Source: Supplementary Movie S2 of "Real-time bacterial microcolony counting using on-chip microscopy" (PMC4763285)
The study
The authors place Staphylococcus epidermidis (ATCC 12228) suspension directly on a CMOS image sensor, cover it with a thin nutrient agarose sheet, and image it without lenses inside a 37 °C incubator (the "ePetri" platform). Shadow images taken under shifting LED illumination are combined computationally into one high-resolution (HR) image per time point.

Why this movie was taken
It shows the image-processing step used for counting and sizing. Left panel: reconstructed HR bright-field grey-scale image; no fluorescent marker is used. Right panel: the same field after edge-detection segmentation in MATLAB, with detected areas light on black and outlines in green. The on-screen label says outlines are for objects with a colony-equivalent diameter above 10 µm (diameter of a circle of the same area). Images were acquired every 20 min; the printed clock runs from 00 h 00 m to 12 h 00 m. The last frame is darkened, apparently a fade-out. Scale bars 100 µm.

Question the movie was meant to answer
What can be detected in this field during incubation, and how does the processed image compare with the HR image over time?

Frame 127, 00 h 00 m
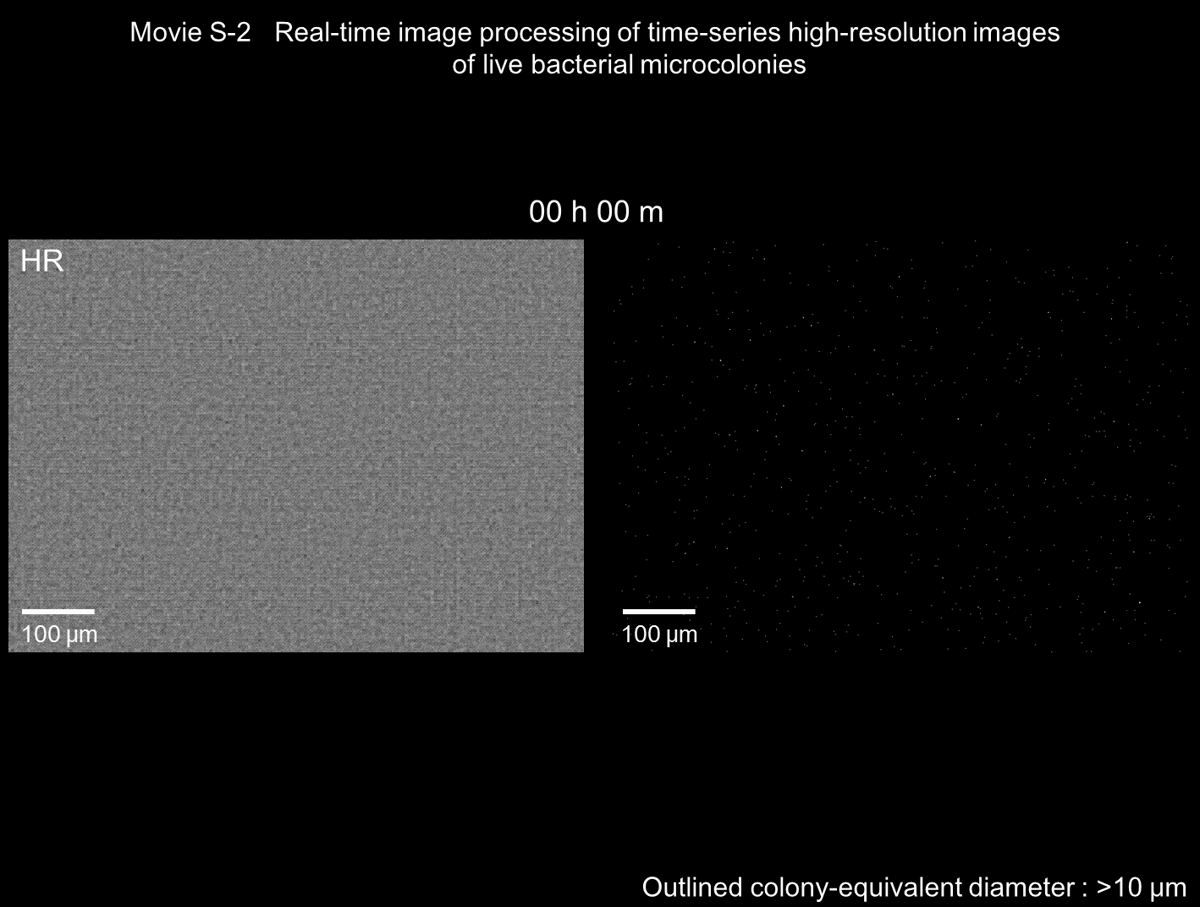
Staphylococcus epidermidis is a non-motile, Gram-positive coccus, known to be about 0.5 to 1 µm wide. Here its cells lie between the sensor surface and a thin agarose sheet that supplies water and nutrients by diffusion. Staphylococci generally divide in successive, roughly perpendicular planes, and the daughters tend to stay attached until wall hydrolases separate them. With no swimming and little room to drift, each founder's descendants should pile up where it landed, so one microcolony can stand for one viable cell or a small starting clump. Without a label, contrast comes from the light that cells block or scatter, and a growing cluster should cast a stronger shadow. The experiment asks when growth at 37 °C makes such clusters detectable, and how faithfully segmentation captures their number and area.

At time zero no microcolony is detectable: the HR image is an even grainy background, and nothing in the processed field is outlined as exceeding 10 µm. The founders are probably present as single cells or small groups, still in lag or only beginning to divide, but this frame cannot show which. The hundreds of faint specks in the processed field match no distinct bodies in the HR image; they are probably mostly background grain picked up by edge detection, although some could be cells. Only persistence and enlargement at a fixed site would identify a speck as a living founder.

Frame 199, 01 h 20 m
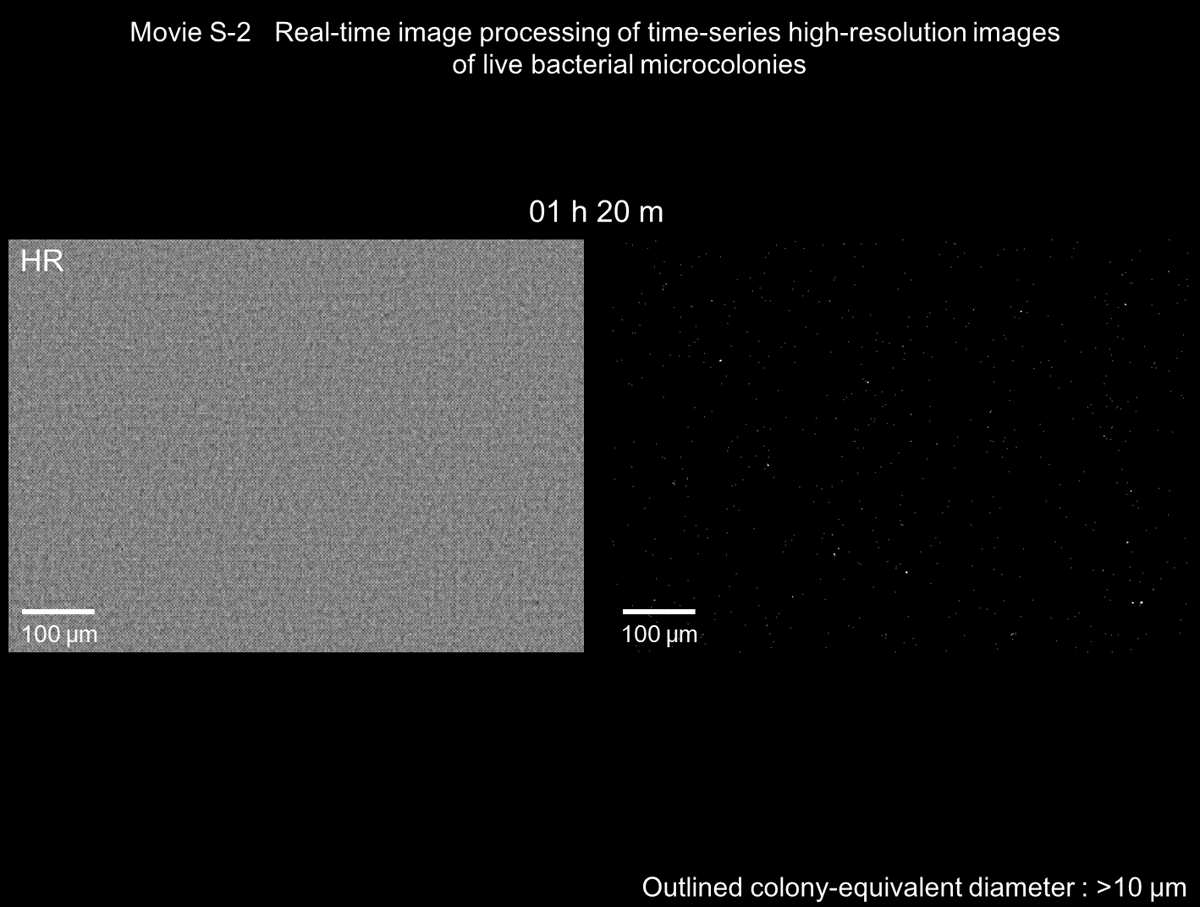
The founders are probably leaving lag, rebuilding ribosomes and enlarging before division, and few if any have visibly multiplied. The companion close-up movie shows two sites in this field: at this time one is still a single dot, and the other is two separate small dots, all in place within the first 40 minutes. Staphylococci in rich medium at 37 °C typically double in about half an hour to an hour once growing, so 80 minutes with so little multiplication suggests a lag of an hour or more. One or two cocci span only 1 to 2 µm, which fits the absence of any outlined object.

About ten specks in the processed field now stand out from the rest. Most have recurred at the same sites since about 00 h 40 m, and several sit on a faint, dark-ringed dot in the HR image, so they are more likely founders than background grain. Two others are doubtful: one near the centre of the field appears only now, and the one nearest the lower right corner matches a dark spot present since time zero, which could be a debris particle. Continued enlargement would be the proof of growth.

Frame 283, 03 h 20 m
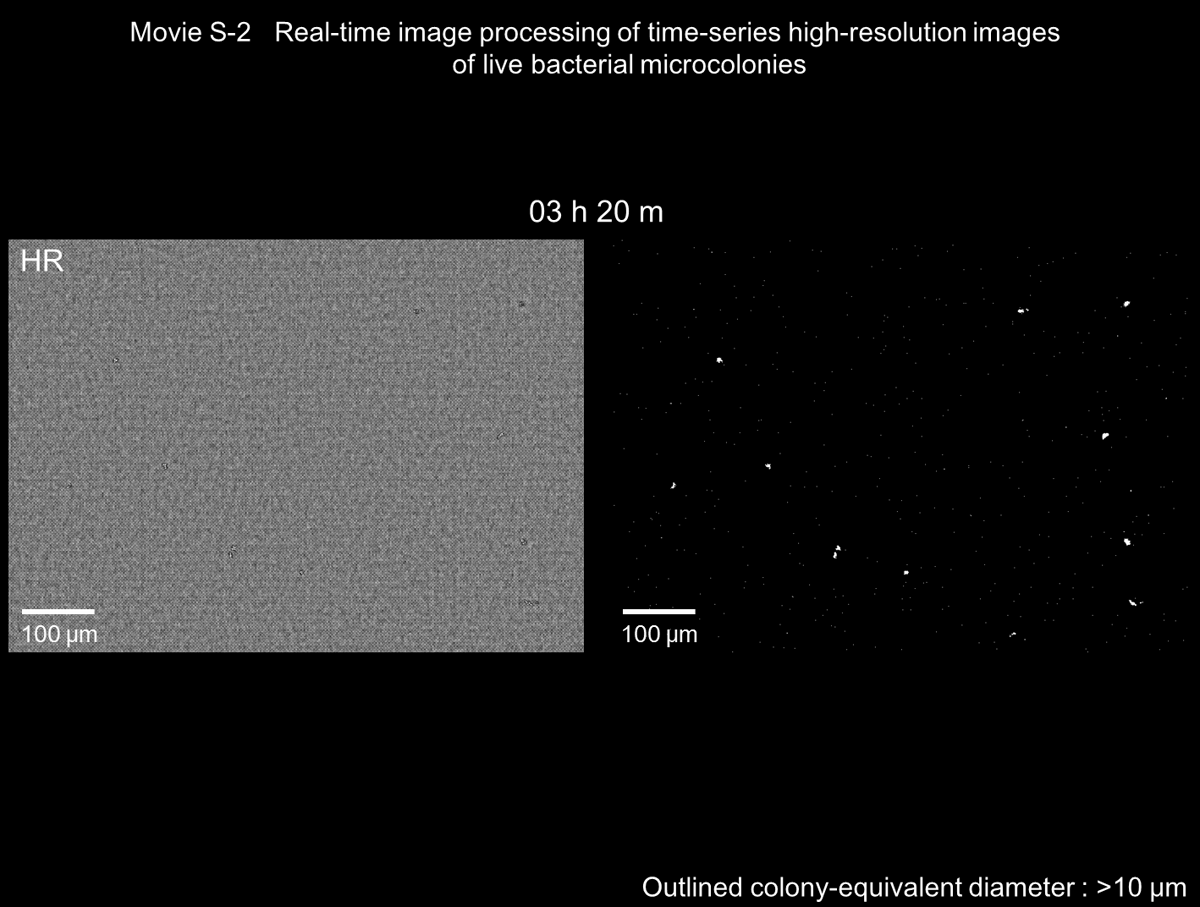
The founders have left lag and are multiplying into microcolonies. Eleven sites that held specks earlier now carry larger, brighter bodies in the processed field, and nearly all match small dark-ringed spots that have emerged in the HR image. Fixed position plus enlargement is what attached, non-motile daughters should produce, and settled debris would not enlarge at so many sites. The earlier specks were therefore mostly real founders, though one near the centre of the field has gone and was probably noise. The dark spot nearest the lower right corner and a faint speck near the lower edge have not enlarged, so they are more likely debris or noise.

Enlargement is clearest after about 02 h 20 m, and the sites are not quite in step, probably because founders differed in lag or starting number. In the companion close-up movie, the single-founder colony left of centre first looks multi-lobed at 02 h 20 m and now holds about six to eight cells, roughly three divisions. None is outlined, so all remain below the 10 µm threshold. Two bodies left of centre lie almost touching; they have been separate dots since the first half hour, so two founding cells are about to merge and be counted as one.

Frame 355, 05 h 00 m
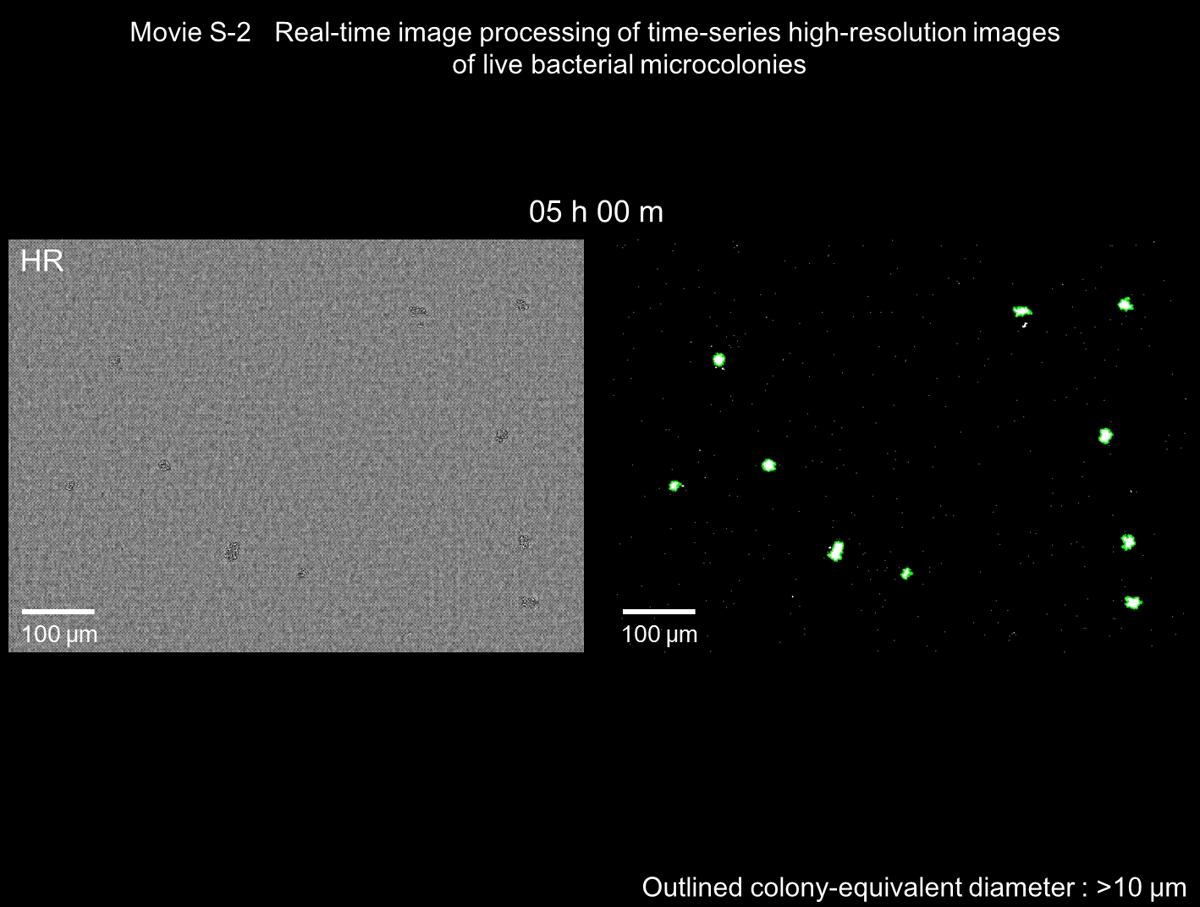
The microcolonies are now in sustained growth: ten have passed the 10 µm threshold, each at a site already occupied at 03 h 20 m and matched by a dark, mottled cluster in the HR image. In the companion close-up movie, the single-founder colony left of centre holds roughly fifteen to twenty visible cells as it crosses the threshold at 04 h 20 m and perhaps forty to fifty now, about five doublings. By that movie's scale bar the same colonies are about 1.6-fold smaller than by this one's, so absolute sizes are uncertain while ratios are not.

The nearly touching pair joined and crossed first, at 03 h 40 m. It is now counted as one elongated colony, so its early lead reflects two founders pooling their descendants. The upper colony right of centre is also elongated, having formed from two adjacent bodies. Six more colonies crossed by 04 h 20 m, one by 04 h 40 m and the last two by 05 h 00 m. This spread probably reflects differences in lag or starting cell number. The lower-edge speck has still not enlarged, so it is more likely debris, a non-dividing cell or noise.

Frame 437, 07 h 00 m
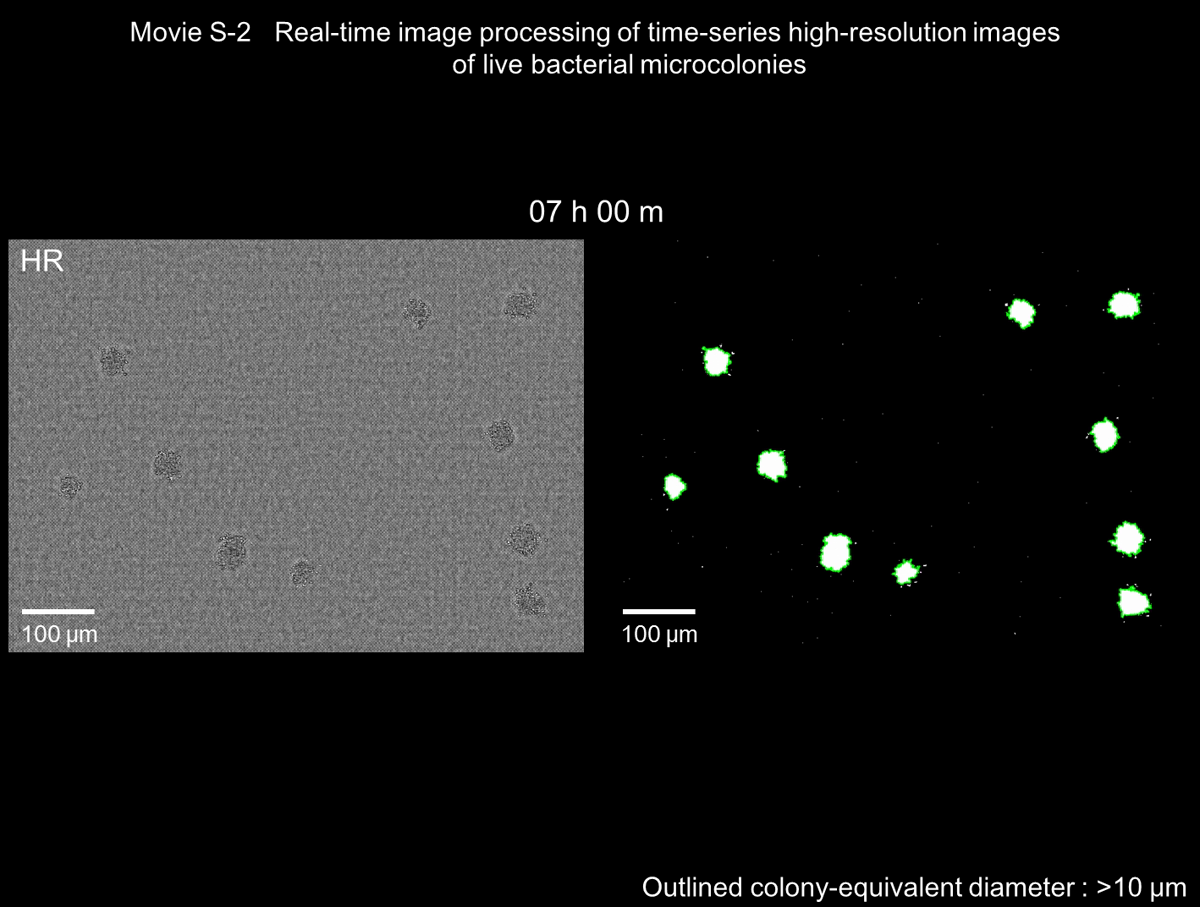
The ten microcolonies keep growing steadily where they were founded. Most go from about 16 to 18 µm to about 35 to 42 µm across in two hours, roughly a fivefold gain in area, or one area doubling about every 50 minutes. Cell number may rise faster if cocci also stack under the agarose, which the outlined area cannot show. If packed in a single layer as in the early clusters, a 40 µm colony would hold several hundred cells. Dividing cells probably push their neighbours outward, with nutrients not yet strongly limiting.

The merged pair becomes rounder as its descendants fill the gaps between them. Below the upper colony right of centre, a small separate cluster, first seen at 03 h 40 m, enlarges and joins it by 06 h 20 m; it was either a late neighbouring founder or displaced daughters, and it is now counted within that colony. The two smallest colonies remain smaller, about 30 µm, as a late start or fewer starting cells would predict. No new outlined colony has appeared, so the viable founders in this field had probably all declared themselves by 05 h 00 m.

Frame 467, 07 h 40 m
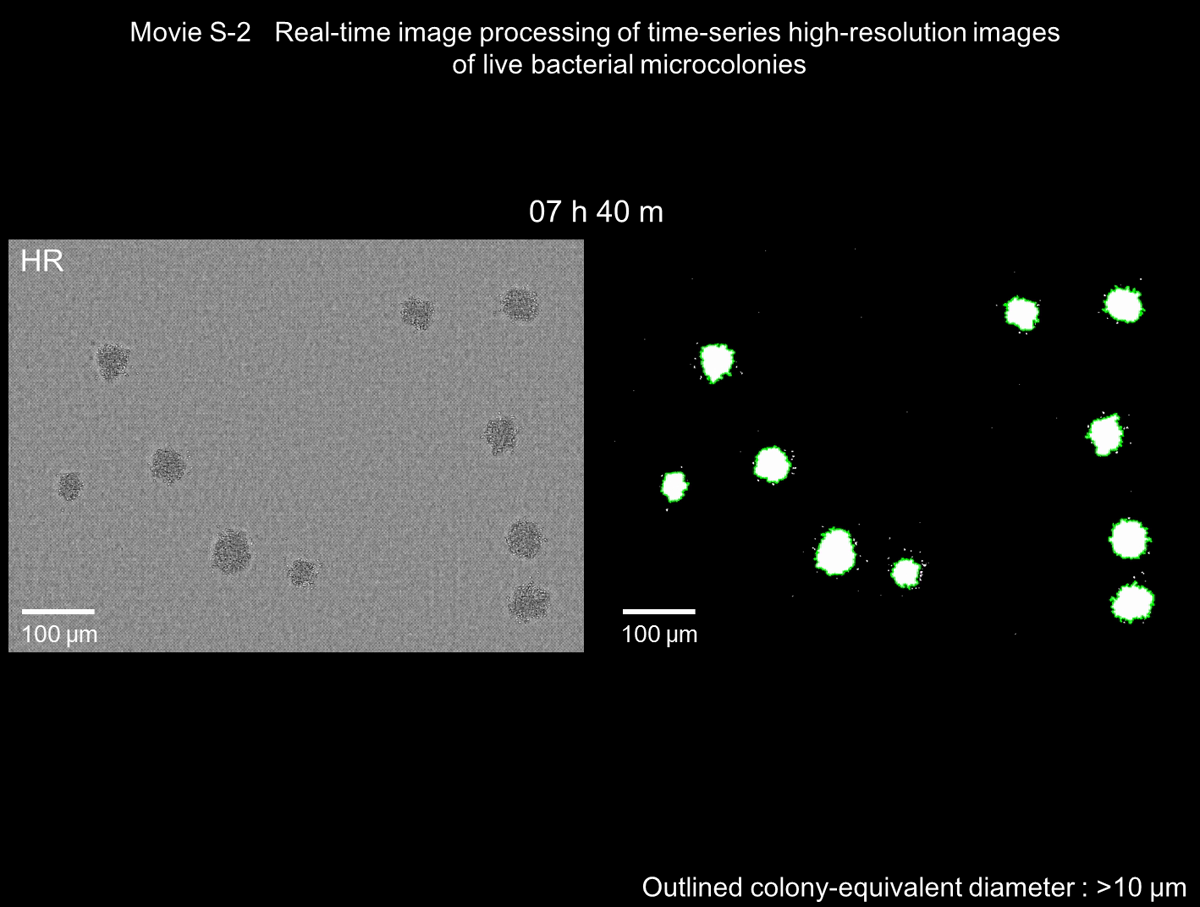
The ten microcolonies keep expanding only slightly more slowly than before, so nutrient supply through the agarose probably does not yet strongly limit division. Most widen from about 35 to 42 µm to about 44 to 53 µm in 40 minutes, roughly a 1.6-fold gain in area, or one doubling about every hour. The merged pair remains largest, at about 55 by 65 µm, and the two smallest reach nearly 40 µm, so their lag persists without widening much.

The cocci now form denser, more evenly dark colonies in the HR image. That could mean gaps are filling or cells are stacking, but the background grain has also softened, so darkness alone cannot prove thickening. The lowest right-hand colony fills out its angular outline, while the upper-left one bulges downward, so local expansion is uneven. Small specks now cluster around colony margins. Many are probably loosened daughters, because the companion close-up movie resolves single cells just outside the dense body of two of these colonies; this strain is known to form little biofilm (PMC7539100), so weak cohesion is plausible. The two lower-right colonies remain separate, but their gap is narrowing, so they may later merge and lower the count.

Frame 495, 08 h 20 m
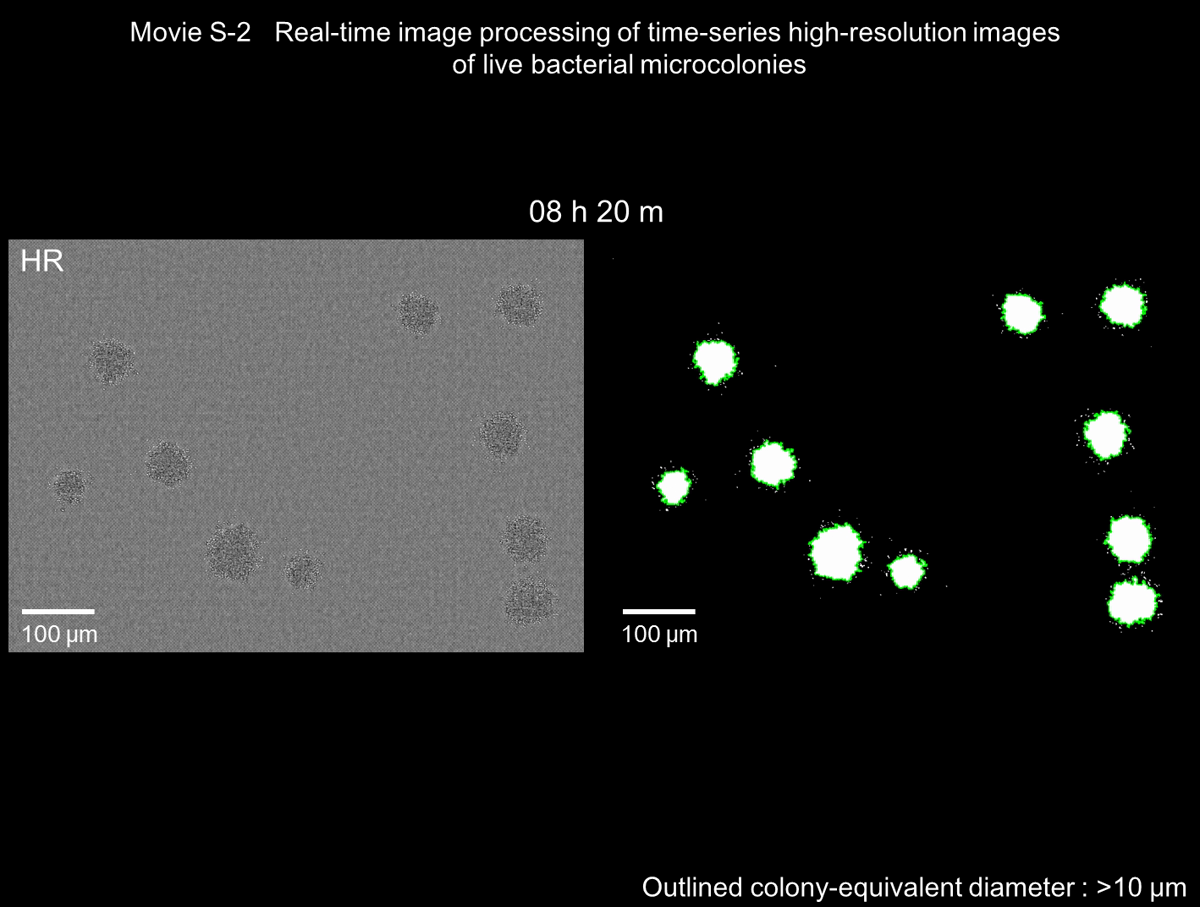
The ten microcolonies are still expanding at their founding sites, but now perhaps by a fairly constant step in width instead of strictly exponentially. Most go from about 50 to 60 µm across in 40 minutes, similar in width gained to the previous interval but only about a 1.4-fold gain in area. This could mean that cells in the interior divide more slowly, or that they stack while only the rim spreads; the outlines cannot separate these.

The merged pair reaches about 75 by 80 µm and is nearly round, and the colony that absorbed a small neighbour has filled its notch, as outward pushing by dividing cocci would predict. The gap between the two lower-right colonies shrinks from about 35 to 20 µm with no sign that their facing edges slow, so competition between them is not evident yet. In the HR image the colonies look paler and grainier as the background darkens, so the darkening I noted at 07 h 40 m is not evidence of stacking.

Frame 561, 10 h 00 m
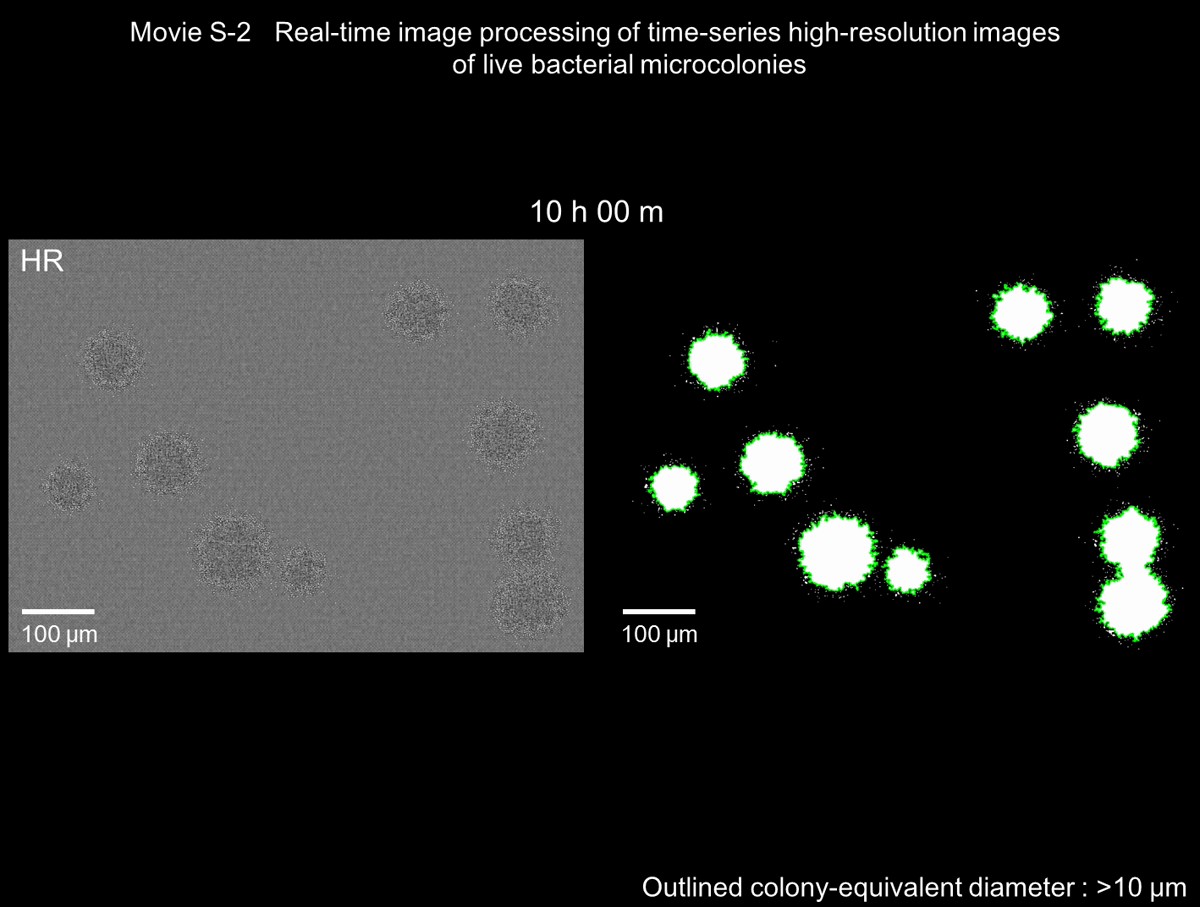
The ten microcolonies keep spreading at their rims, but the advance begins to slow. Most widen from about 55 to 60 µm to about 75 to 85 µm in 100 minutes; they gain about 15 µm in width over the first hour, as before, but only 6 to 7 µm over the last 40 minutes. Area doubling therefore lengthens from about 75 minutes to well over two hours. Probably cocci near the edge drive most of the spread, while interior cells divide more slowly or stack.

The two lower-right colonies meet at 09 h 20 m, and the neck between them widens through 10 h 00 m, as continued growth into the gap would predict. They are now enclosed in one outline, so ten colonies give only nine outlines; early counting avoids this undercount.

The largest colony reaches about 105 µm and leaves only some 15 µm to its small neighbour. That neighbour gains about 14 µm, against 18 µm for the similarly small colony at far left, a weak hint of nutrient competition. Colony shadows stay pale and grainy, so thickening remains unresolved, but in the HR image they reach 5 to 9 µm beyond the outlines. In the companion close-up movie this margin is a fringe of loosened single cells, so segmentation now follows the dense body rather than the outermost cells.

